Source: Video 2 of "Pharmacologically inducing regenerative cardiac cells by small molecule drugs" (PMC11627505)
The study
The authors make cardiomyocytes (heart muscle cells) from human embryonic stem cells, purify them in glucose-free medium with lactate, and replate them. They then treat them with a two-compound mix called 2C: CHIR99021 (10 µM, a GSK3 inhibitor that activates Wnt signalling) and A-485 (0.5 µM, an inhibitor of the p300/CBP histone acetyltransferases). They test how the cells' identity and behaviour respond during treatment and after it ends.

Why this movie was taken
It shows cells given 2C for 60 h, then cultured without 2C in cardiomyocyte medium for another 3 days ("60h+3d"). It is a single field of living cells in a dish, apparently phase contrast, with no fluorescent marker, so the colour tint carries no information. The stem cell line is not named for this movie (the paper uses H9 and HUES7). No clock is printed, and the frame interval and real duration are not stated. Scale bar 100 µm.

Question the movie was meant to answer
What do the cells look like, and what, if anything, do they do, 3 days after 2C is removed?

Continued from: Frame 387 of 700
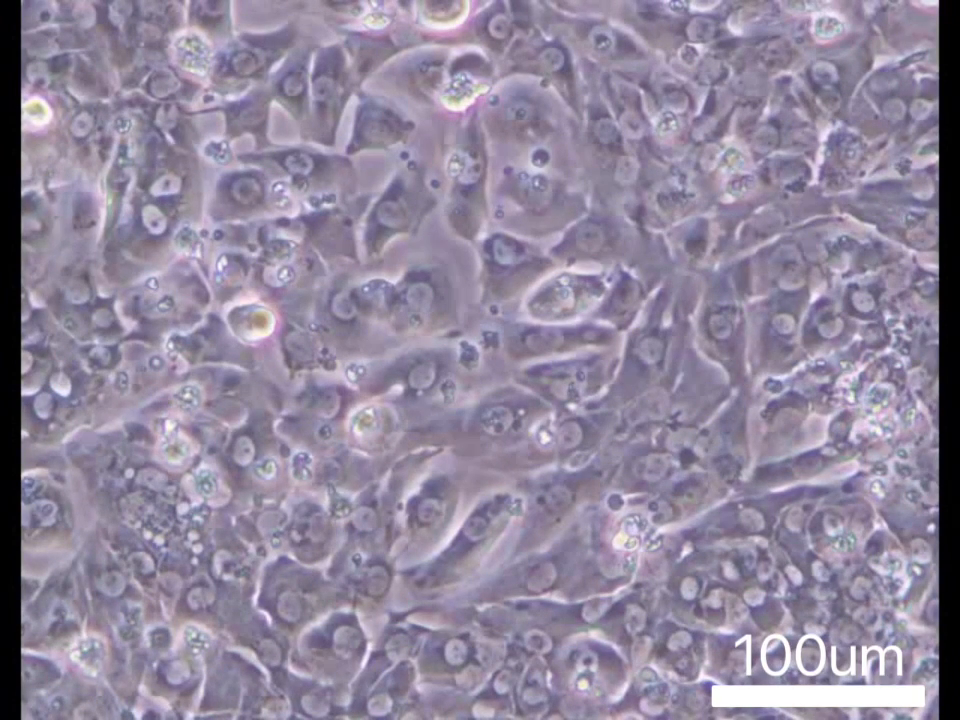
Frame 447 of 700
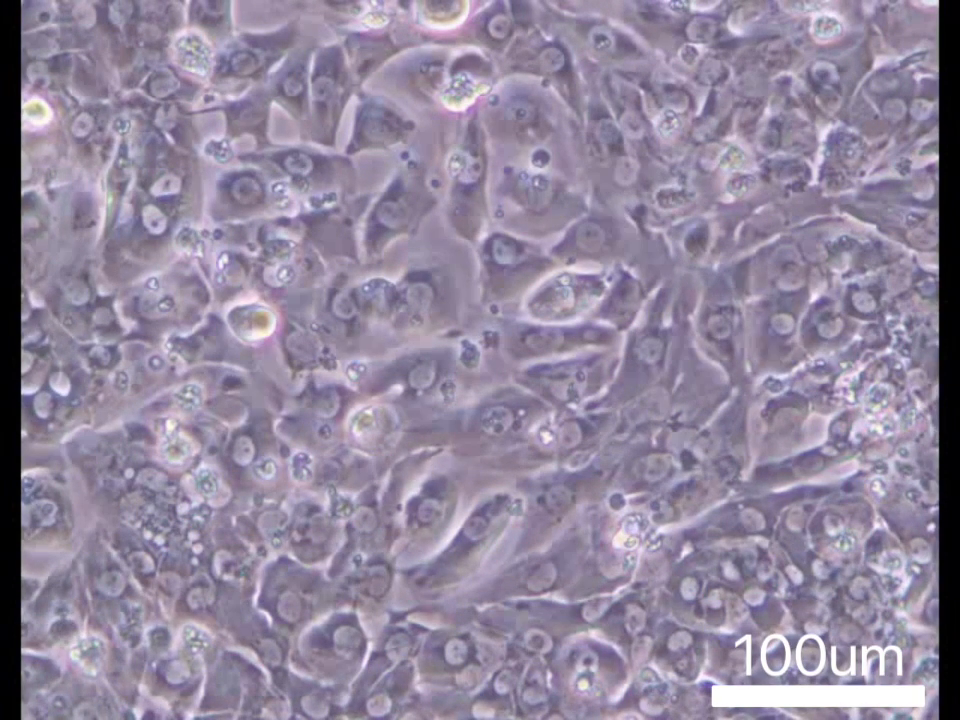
The cardiomyocytes contract a fifth time, almost exactly when a slow pacemaker predicted. The layer rests until about frame 439; by 447 the dark-centred cell above the tapering cells is narrower and darker, its neighbour's granules are sharply bunched, and the layer as a whole is within a few per cent of its full displacement. Five onsets are now about 104 to 108 frames apart, some 3.6 s or 17 beats per minute if playback is 30 frames per second. Slow rest followed by abrupt shortening fits gradual pacemaker depolarisation that triggers calcium release, although neither is visible here.

The movement is again widespread. About seven tenths of the field shifts by more than 0.1 µm, and the strongest groups by over a micrometre, each along the same path as in earlier beats. The lens-shaped cell holds its shape, and the broad, binucleate cell is displaced mostly at one end. A repeatable pattern of strong and weak areas suggests lasting differences between cells in contractile machinery or anchorage, and makes chance noise an unlikely source.

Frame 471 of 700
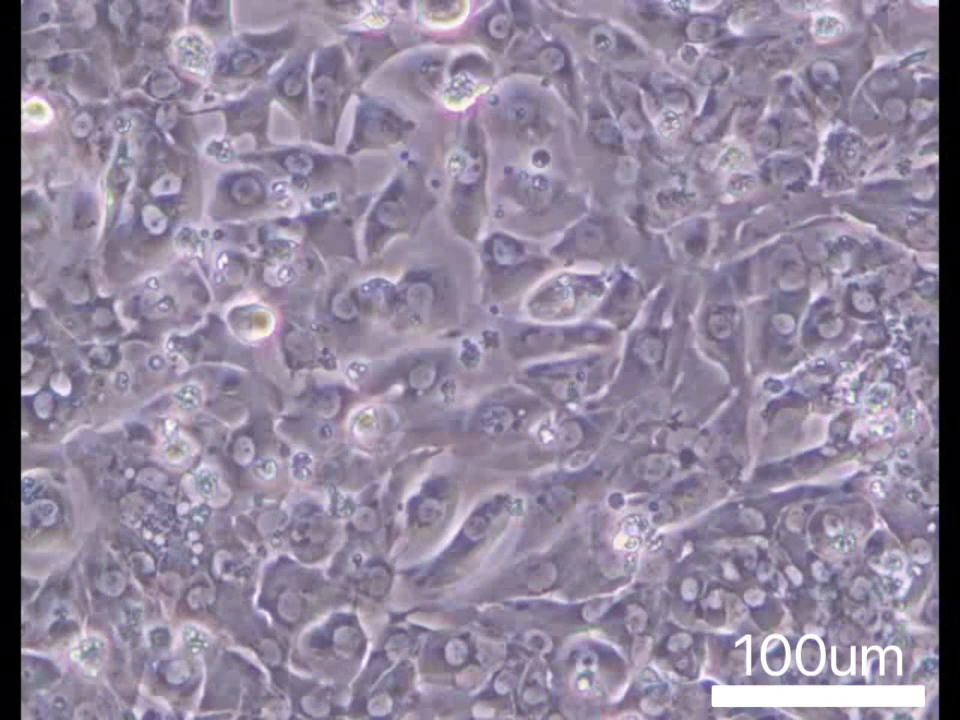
The cardiomyocytes hold and then release their fifth contraction. The layer stays fully drawn in until about frame 463, recoils to half by about 467, and has roughly a third of its displacement left at frame 471. The dark-centred cell broadens, pales and regains its angular borders, and its neighbour's bunched granules become diffuse again. The fast part of the release takes only a few tenths of a second if playback is 30 frames per second. That fits cytosolic calcium falling and freeing the sarcomeres while stretched neighbours and adhesions pull the cells back out, though none of this is labelled.

Release is not simultaneous. The dark-centred cell and the group beside the thin, stretched cells are mostly back at frame 471, whereas margin cells still keep more than half of their displacement, and the vacuole-rich cells are only now returning from a later peak. Slower calcium clearance in some cells could do this; so could early-relaxing cells being stretched by those that still hold tension. The rhythm so far predicts the next onset near frame 548.

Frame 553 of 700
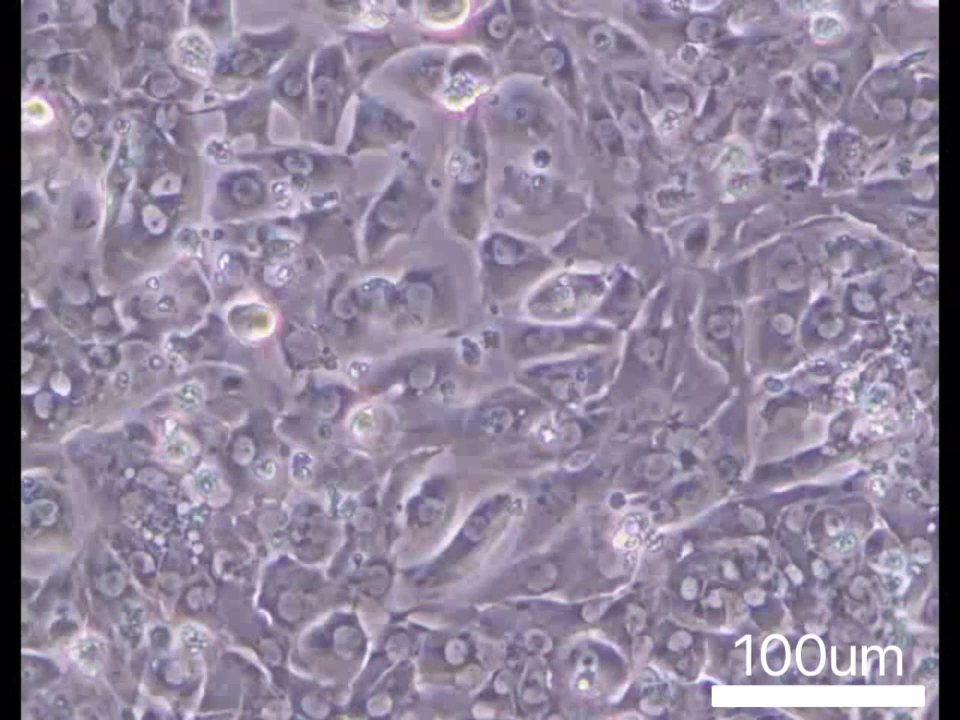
The cardiomyocytes finish relaxing, rest, and contract a sixth time, close to the predicted frame 548. The tail of the fifth beat fades by about frame 490, and the layer then holds still until the late 540s. By frame 553 it has covered about four fifths of its full movement: the dark-centred cell above the tapering cells is compact and darker, its neighbour's granules are sharper and shifted, and groups at the field margins and beside the thin, stretched cells have moved by most of a micrometre or more. Six onsets spaced 104 to 108 frames apart make a steady pacemaker much likelier than isolated twitches.

The granular cells on the side away from the broad, binucleate cell also move with this beat, as they did before, so the contracting area extends well beyond the dark-centred cell. Around the refractile, rounded body some fine detail fades through compression, but the cells there also shift by about 0.2 µm and in the usual direction. After 2C, excitation linked to shortening is therefore shared through much of this field, though unevenly.

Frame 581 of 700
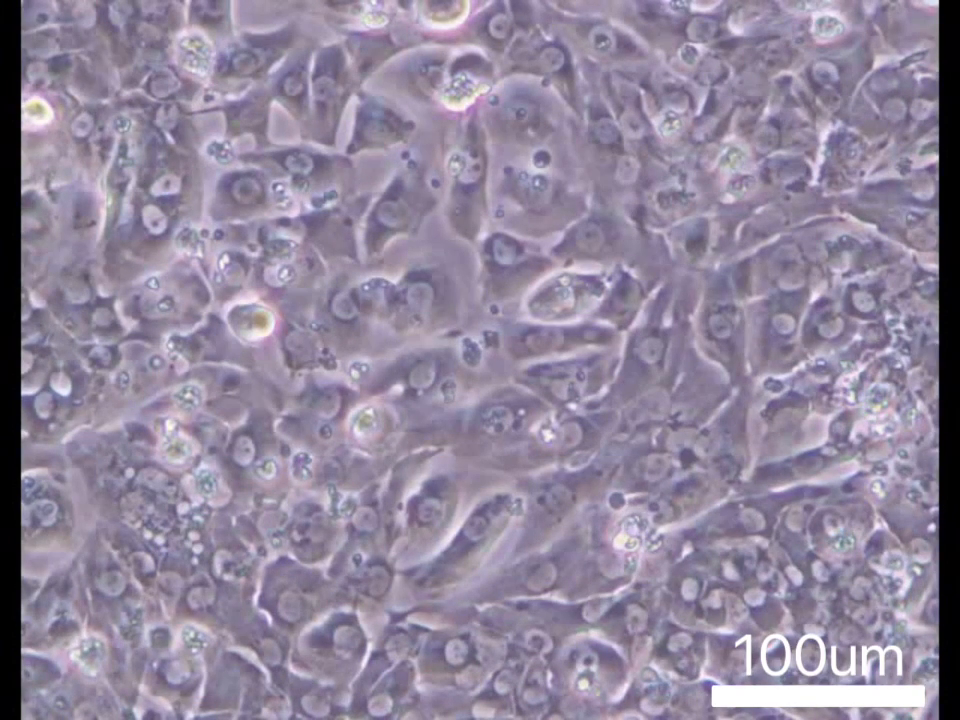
The cardiomyocytes hold their sixth contraction and relax. They reach full displacement near frame 555 and keep it to about 569; release is half complete by about 575, and roughly a quarter of the movement remains at frame 581. The dark-centred cell accordingly stays compact past frame 560, begins to widen in the late 560s, and is broad and paler by 581. If playback is 30 frames per second, the hold lasts nearly half a second and the fast part of the release a few tenths of a second. This fits sustained and then falling cytosolic calcium, with cross-bridges releasing while stretched neighbours and adhesions recoil, though calcium and sarcomeres remain unseen.

The granular neighbours and the cells beside the thin, stretched ones recoil on the same schedule, and the crowded, vacuole-rich cells follow some ten frames later. Around the refractile, rounded body, nuclei regain their detail, so part of their earlier fading was compression, on top of a small real displacement that now reverses. The rhythm predicts the next onset near frame 656.

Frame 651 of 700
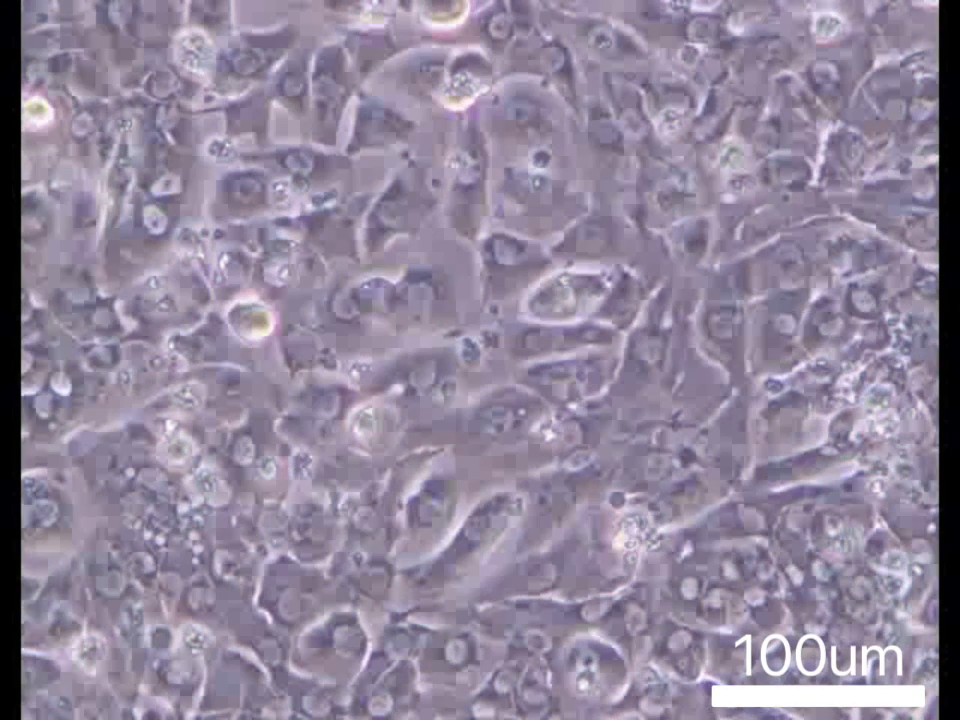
The cardiomyocytes finish relaxing and stay at rest; no new beat has begun by frame 651. The tail of the sixth beat fades by about frame 600, and for the next fifty frames the dark-centred cell above the tapering cells, its granular neighbours, the margin cells and the vacuole-rich group all keep their resting positions to within a few hundredths of a micrometre. This is the diastolic pause expected between beats, when calcium is low and cross-bridges are mostly detached, though neither is visible. At the usual spacing the next contraction is due near frame 656.

At frame 651 itself nuclei and borders fade abruptly across the field and edges around the dark-centred cell look harder and brighter. The cells have not moved, so this is blocky loss of video detail and not shortening. The distinction matters because a similar loss came near frame 135, during a contraction; only displacement followed by return, not a change in sharpness, shows that cells are beating.

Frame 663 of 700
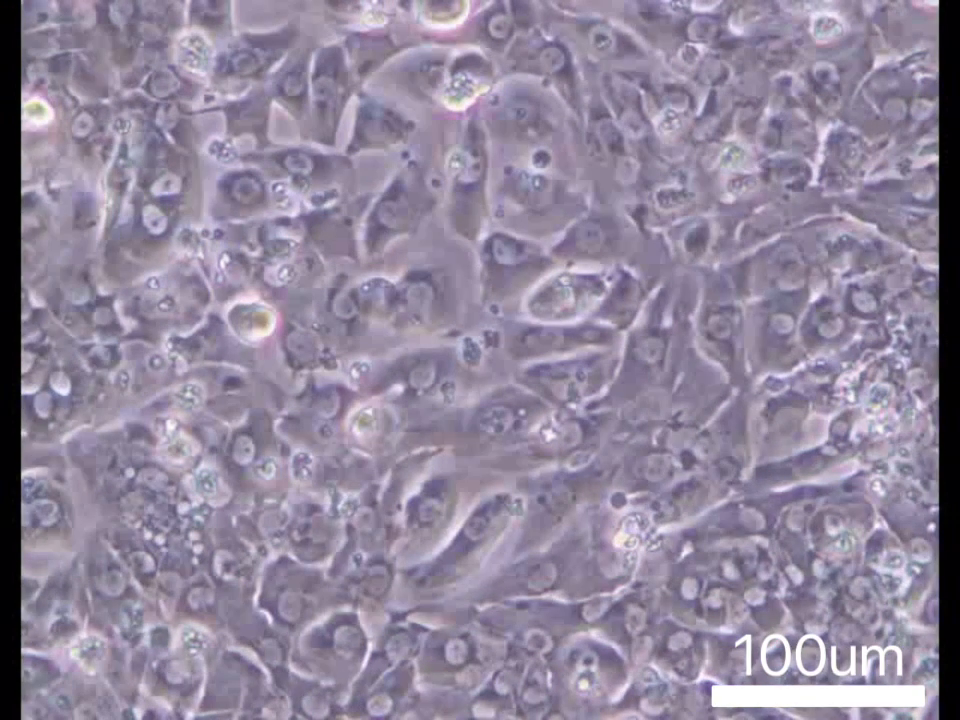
The cardiomyocytes start their seventh beat, on time. They are still at rest in the first few frames. From about frame 657 the dark-centred cell above the tapering cells narrows and darkens, its neighbour's granules gather into a distinct cluster, and groups across the field move along the same paths as before; by frame 663 they have covered almost nine tenths of the full movement. At the assumed 30 frames per second most of the shortening takes about 0.2 to 0.3 s, as expected when calcium release engages the sarcomeres, though neither is visible here. The onset lies about 108 frames after the last, so the slow rhythm still holds.

By frame 663 nuclei and borders also sharpen across the whole field, which is recovery from the loss of video detail at 651. It cannot account for the beat, because cells in different groups shift in different directions, the strongest by about a micrometre, as they did in the six earlier contractions. The lens-shaped cell hardly moves. Relaxation has yet to follow.

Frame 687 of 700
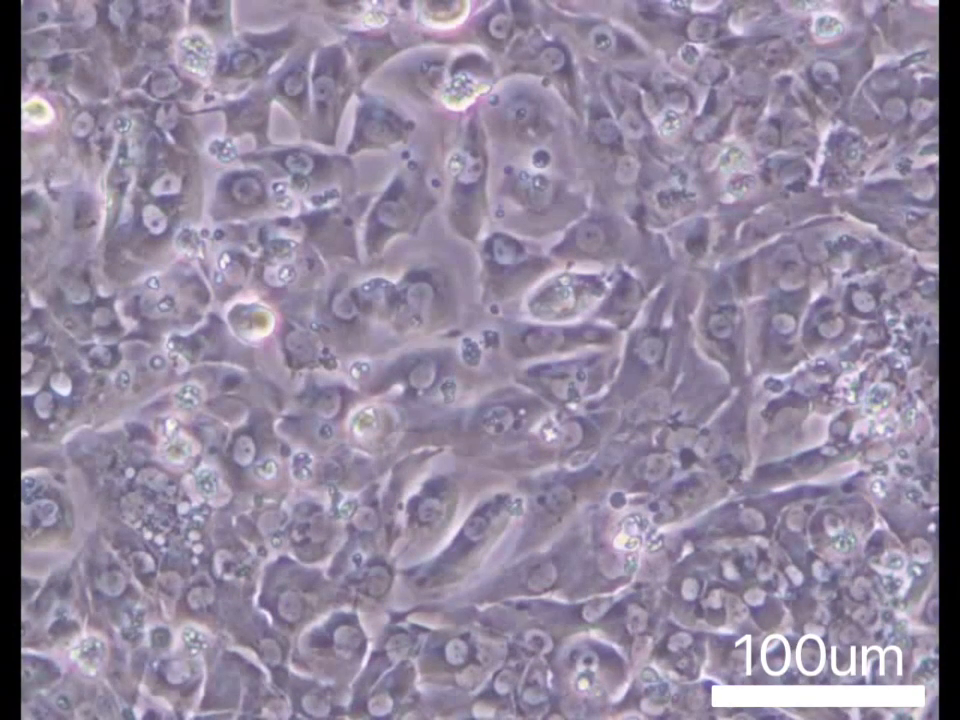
The cardiomyocytes hold and release their seventh contraction. The layer stays drawn in until about frame 677, recoils to half by about 683 and keeps a little over a quarter of its displacement at frame 687. The dark-centred cell broadens and pales over these last frames, and its neighbour's clustered granules turn diffuse. Release at this speed, a few tenths of a second if playback is 30 frames per second, is expected when calcium falls, cross-bridges detach and stretched neighbours recoil. A compression refresh near frame 675 comes just before the return but would not move cells back along the paths by which they came.

Margin cells still hold more than half of their displacement, and the vacuole-rich cells again lag. The end of the broad, binucleate cell has returned, and the lens-shaped cell has scarcely moved. The next contraction, expected near frame 764, falls beyond the movie's end.

Three days after 2C withdrawal, much of this layer therefore probably has working excitation–contraction coupling on one slow rhythm. This field alone cannot show whether that was regained or never lost.

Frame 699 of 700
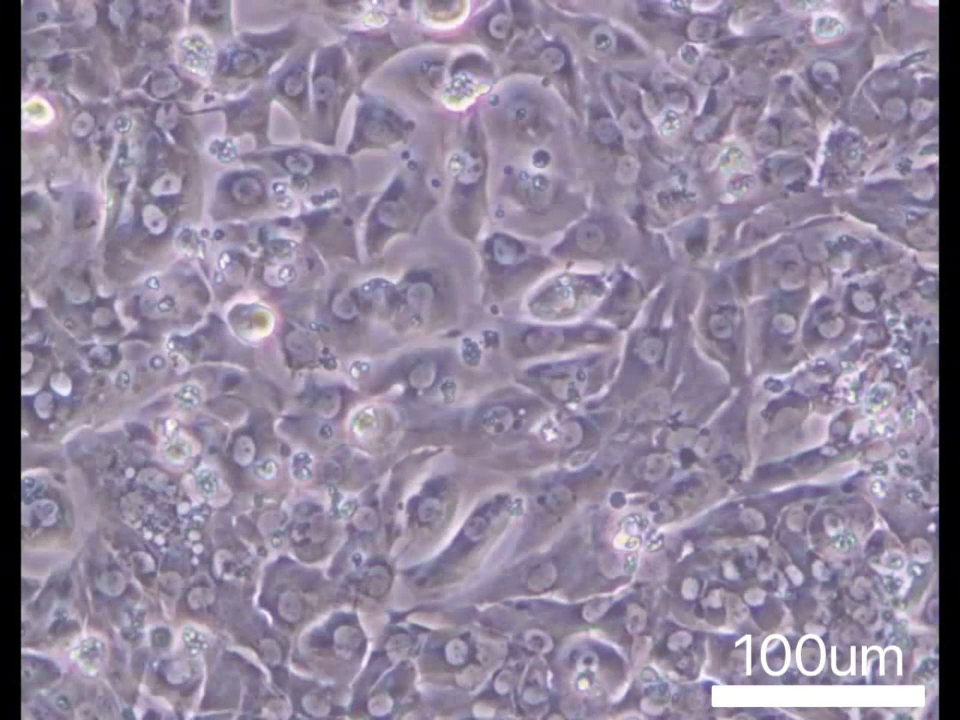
The cardiomyocytes are in the last, slow part of relaxation as the movie ends. Displacement left from the seventh beat falls from about a quarter to about a sixth of its peak; the dark-centred cell and its neighbour's granules have almost reached their resting places, while margin cells still creep back. That fits a late fall in cytosolic calcium and slow elastic settling before diastole, although neither is visible here. At the assumed 30 frames per second the interval is only 0.4 s and no new beat was due, so it leaves the rhythm of about one beat per 107 frames unchanged.

Three days after 2C withdrawal, then, the field holds an attached layer of mixed cell shapes that beats slowly and regularly. Much of it moves together, with strong, weak and nearly still cells side by side. Motion alone cannot tell a cell that shortens from one that is dragged, so a calcium or sarcomere reporter would be needed to say which cells contract, and a recording of the same cells during 2C to show that beating was lost and then recovered.

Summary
Human stem-cell-derived cardiomyocytes beat when depolarisation triggers calcium release, sarcomeres shorten, and calcium reuptake lets them lengthen. Gap junctions and adhesions can pass excitation and force to neighbours. Here, three days after 2C withdrawal, an attached layer of broad, elongated and crowded cells beats seven times.

Contractions begin near frames 17, 125, 229, 333, 441, 549 and 657. Each rises within about ten frames, is half released some 23 frames after it is half developed, and ends in a slow tail and a rest. The spacing of 104 to 108 frames would mean roughly 3.6 s, or 17 beats per minute, at an assumed 30 frames per second; true timing is unknown. Some seven tenths of the field moves by more than 0.1 µm in every beat, the strongest groups by 1 to 1.7 µm, each toward its own centre and along the same path every time. One regular pacemaker, inside or outside the field, probably drives this, but voltage, calcium and sarcomeres are not visible.

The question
Largely answered. Three days after 2C removal, the cells form a nearly continuous layer of mixed shapes, many with clear nuclei and granules (frames 1 and 699), and they beat slowly and regularly: compare the dark-centred cell and its neighbours contracted at frames 35, 245 and 459 with their resting shape at 121, 221 and 433. Video detail drops abruptly at frames 135 and 651, but it does not explain the beats, since displacement is absent at 651 and present in sharp frames elsewhere. Another movie of the paper shows lactate-selected cardiomyocytes beating as a dense sheet; its time scale is also unstated, so the rates cannot be compared. With no recording of these cells during 2C, the movie cannot show that beating was lost and regained, and shape cannot establish the identity of each cell.

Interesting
1. The beat is shared but uneven. The lens-shaped cell and the bright oval nuclei stay within about 0.1 µm, the broad, binucleate cell is tugged mostly at one end, and other groups move by over a micrometre. Still cells might lack organised sarcomeres, be quiescent, no longer be cardiomyocytes, or be held by balanced pulls; in one commercial preparation 17% of single cardiomyocytes did not beat (PMC8699770). I am sure of the unevenness, unsure of the cause. Calcium imaging, then staining the same field for troponin T and connexin 43, would separate these.

2. The crowded, vacuole-rich cells and the border beside them are first tugged slightly one way, then swing the other way about ten frames late in every beat. On rigid plastic, unequal neighbours can shorten and stretch one another even when excitation is uniform (PMC9299844); delayed local excitation is the alternative. I am confident of the delay. Voltage or calcium imaging, and replating on a soft gel, would test it.

3. The broad central cell appears to hold two nuclei. In other cardiomyocytes CHIR favoured mononucleated cells and its absence multinucleated ones (PMC11784517), so this need not be a CHIR effect; it could predate treatment, follow withdrawal, or be two overlapping cells. I am fairly sure of two nuclei, unsure of origin. Membrane staining, EdU and lineage-tracked imaging against untreated controls would test it.

4. Several refractile clusters creep by about 3 to 6 µm over the movie, mostly in one direction, while nuclei end within about 0.7 µm of where they began. They are probably dying cells or fragments carried by medium flow, which could mean continuing loss from the layer. I am confident of the movement, less so of their identity. Viability and annexin V staining, with gentle washing and untreated controls, would test this.

